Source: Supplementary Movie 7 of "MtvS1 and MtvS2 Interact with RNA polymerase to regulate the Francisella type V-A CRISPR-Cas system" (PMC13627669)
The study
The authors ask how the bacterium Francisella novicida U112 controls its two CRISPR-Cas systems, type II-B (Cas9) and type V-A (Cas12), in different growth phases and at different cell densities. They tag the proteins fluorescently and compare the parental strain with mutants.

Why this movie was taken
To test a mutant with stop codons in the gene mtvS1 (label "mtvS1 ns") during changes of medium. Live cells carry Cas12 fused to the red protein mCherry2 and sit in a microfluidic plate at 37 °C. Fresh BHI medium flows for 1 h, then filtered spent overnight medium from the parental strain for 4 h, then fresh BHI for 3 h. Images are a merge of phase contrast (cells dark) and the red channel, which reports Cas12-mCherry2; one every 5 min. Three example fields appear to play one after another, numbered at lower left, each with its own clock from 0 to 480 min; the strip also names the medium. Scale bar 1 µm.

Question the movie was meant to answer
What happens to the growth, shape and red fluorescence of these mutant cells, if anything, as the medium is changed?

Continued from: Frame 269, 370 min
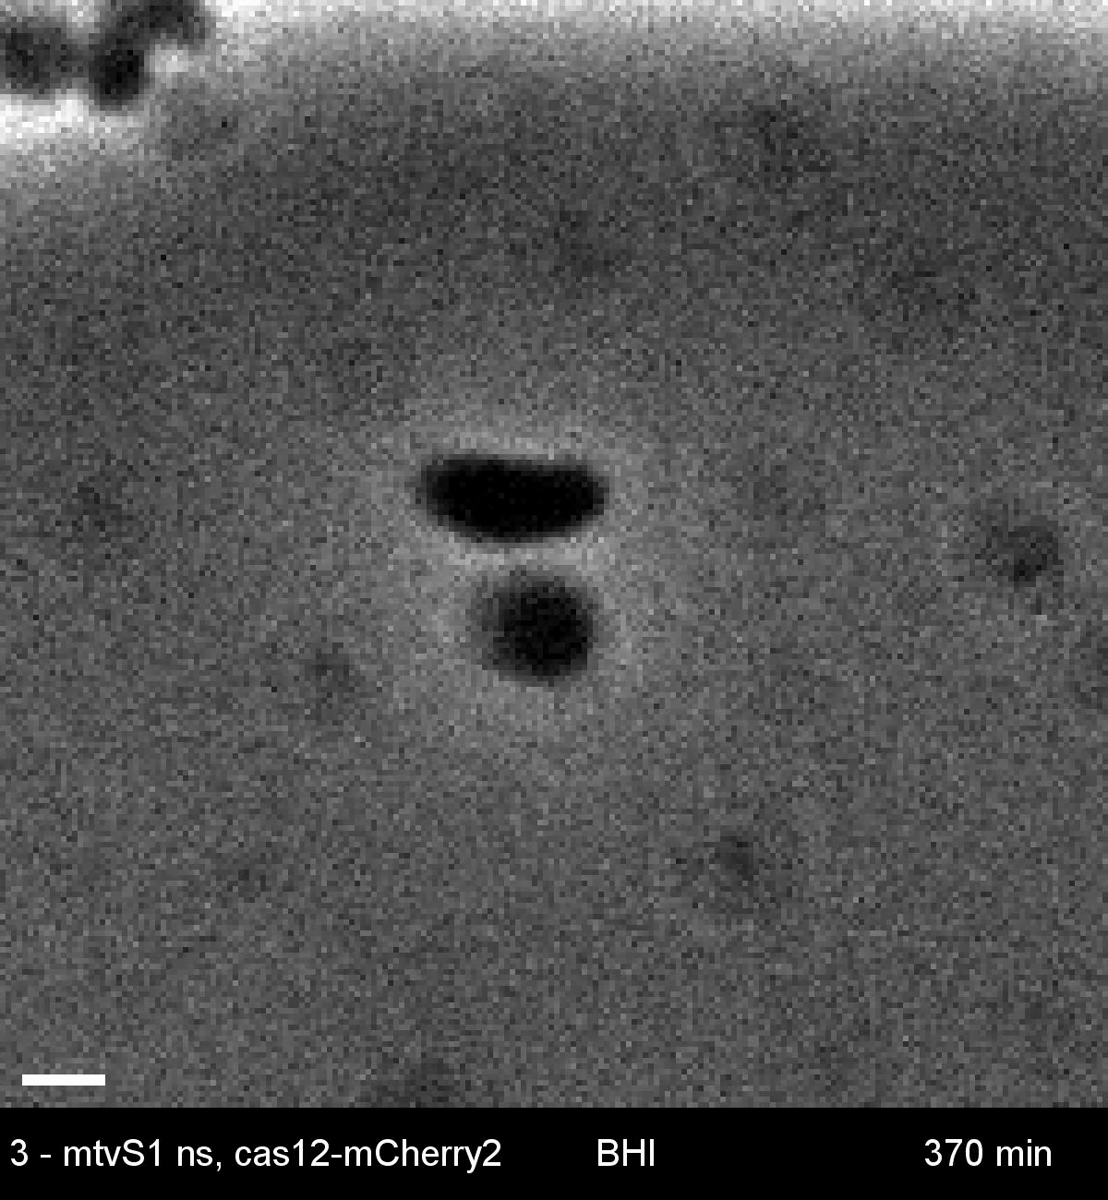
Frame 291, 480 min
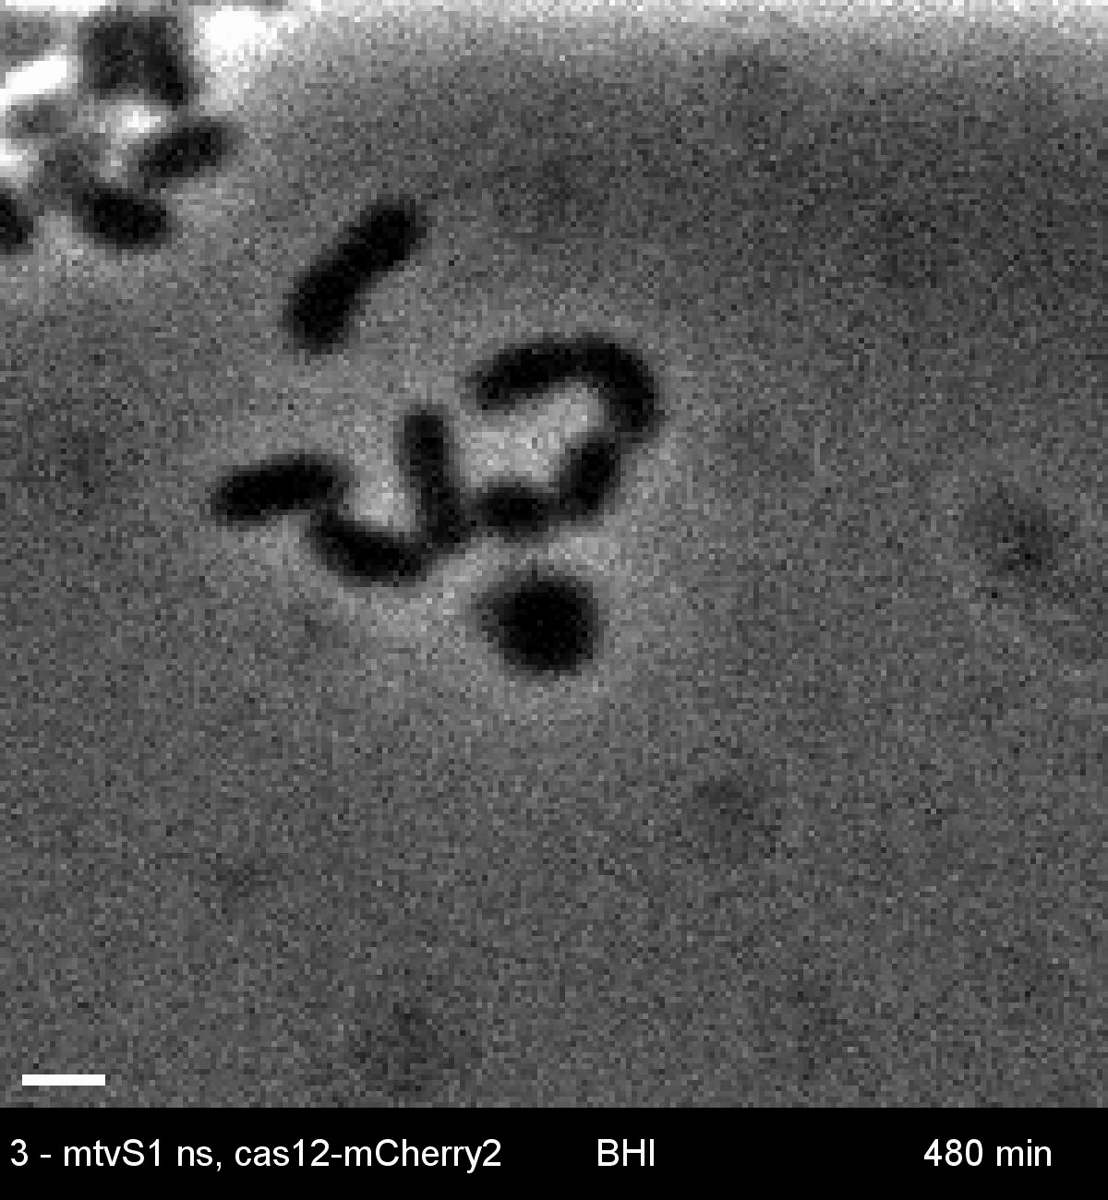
The recovering sister founds a lineage of proper rods by dividing faster than it grows. Its indentation was probably an early furrow: by 390 min an off-centre neck separates a large lobe from a smaller one, and by 405 min the larger lobe has a second waist. The chain then buckles and hinges apart, leaving about seven or eight bodies by 480 min, some perhaps still linked. Widths fall from about 1 to 0.6–0.7 µm while estimated total volume rises only two- to threefold, so the oversized cell was probably partitioned by reductive divisions as sidewall synthesis regained control. A free rod appears at 450 min, just as the chain loses a middle segment, so it is probably released progeny; it then lengthens. The corner cells also become separate rods.

The larger sister stays round, about 1.2 µm wide and undivided, so sisters again differ sharply in recovery.

Cas12-mCherry2 never becomes detectable. All three fields show reversible arrest and rounding without visible Cas12 induction, so this shape response does not require functional *mtvS1*. The parental strain's movie under the same regime shows both rounding and a rise in Cas12 signal, so the mutant appears to lose the Cas12 response specifically.

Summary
*F. novicida* can respond to crowded, spent medium by changing its growth, its wall and, potentially, its Cas12 level, which the mCherry2 fusion reports. In fresh BHI (0–60 min), *mtvS1* mutant rods about 0.7 µm wide elongate, and several divide. Spent medium arrives at 60 min, and between 60 and 65 min rods in all three fields shorten and widen while their outline area hardly changes; division stops. Some are spheres almost at once, while ovals keep rounding slowly, in field 1 until about 290 min. The first step is too fast to need growth, so the existing wall probably yields to turgor. None visibly lyses.

Fresh BHI returns at 300 min. Cells reshape by about 315–350 min, as growth breaks the symmetry of the round bodies, then form lobes, necks and new axes. Divisions follow from about 365 to 480 min and progeny narrow to 0.6–0.7 µm, so division outpaces growth until normal width returns. Some cells remain round at 480 min. Cas12-mCherry2 stays undetectable in every cell throughout, whether growing, arrested or recovering.

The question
The mutant cells grow as rods in fresh BHI (field 1, 0 min), arrest and round in spent medium, then mostly resume rod growth and division in fresh BHI (410 and 480 min), while a minority stay round. Red fluorescence does not visibly change, and isolated bright pixels lie outside the cells. In the parental strain's movie under the same regime (Supplementary Movie 5, same stated contrast), cells also arrest and round, but red signal rises above background in some arrested cells and falls as lineages regrow. Arrest, rounding and recovery therefore do not need *mtvS1*, whereas visible Cas12 induction does. Two limits remain: background noise reaches the display in the parental movie but not here, so a weak rise in the mutant could be hidden, and these movies do not show the gene restored. Dilution cannot explain absence during arrest.

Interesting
1. Sisters recover differently. In fields 1 and 3 one sister founds rods while the other stays round, and field 1's round cell still grows from about 1.2 to 1.45 µm across, nearly doubling its volume, before stopping at about 440 min. This could be bet-hedging, damage or chance loss of a division axis. The difference is clear, but its cause is unknown. Longer recovery with viability dyes and FtsZ and DNA markers would separate these.

2. Spent medium collapses rod shape within five minutes, and reversibly. In another movie (Supplementary Movie 8), parental cells in heat-treated spent medium slow almost to a halt yet mostly stay rods, so nutrient depletion alone does not explain rounding; something heat-sensitive, perhaps a wall-cutting enzyme, may act. I am confident of the speed, not the mechanism. Fluorescent D-amino acids, frames every few seconds at the switch, and spent medium split by size or adjusted for pH and osmolarity would test it.

3. Oversized cells return to rods through lobes and rapid divisions. Field 3's sister makes about seven or eight bodies while volume rises only an estimated two- to threefold. In *Bacillus subtilis*, round cells regrow rods from local bulges [PMC5854468], and something similar may happen here. Chromosomes may replicate before division resumes, which is speculative. DNA labelling and three-dimensional lineage tracking would test it, since overlap and arrivals blur counts.

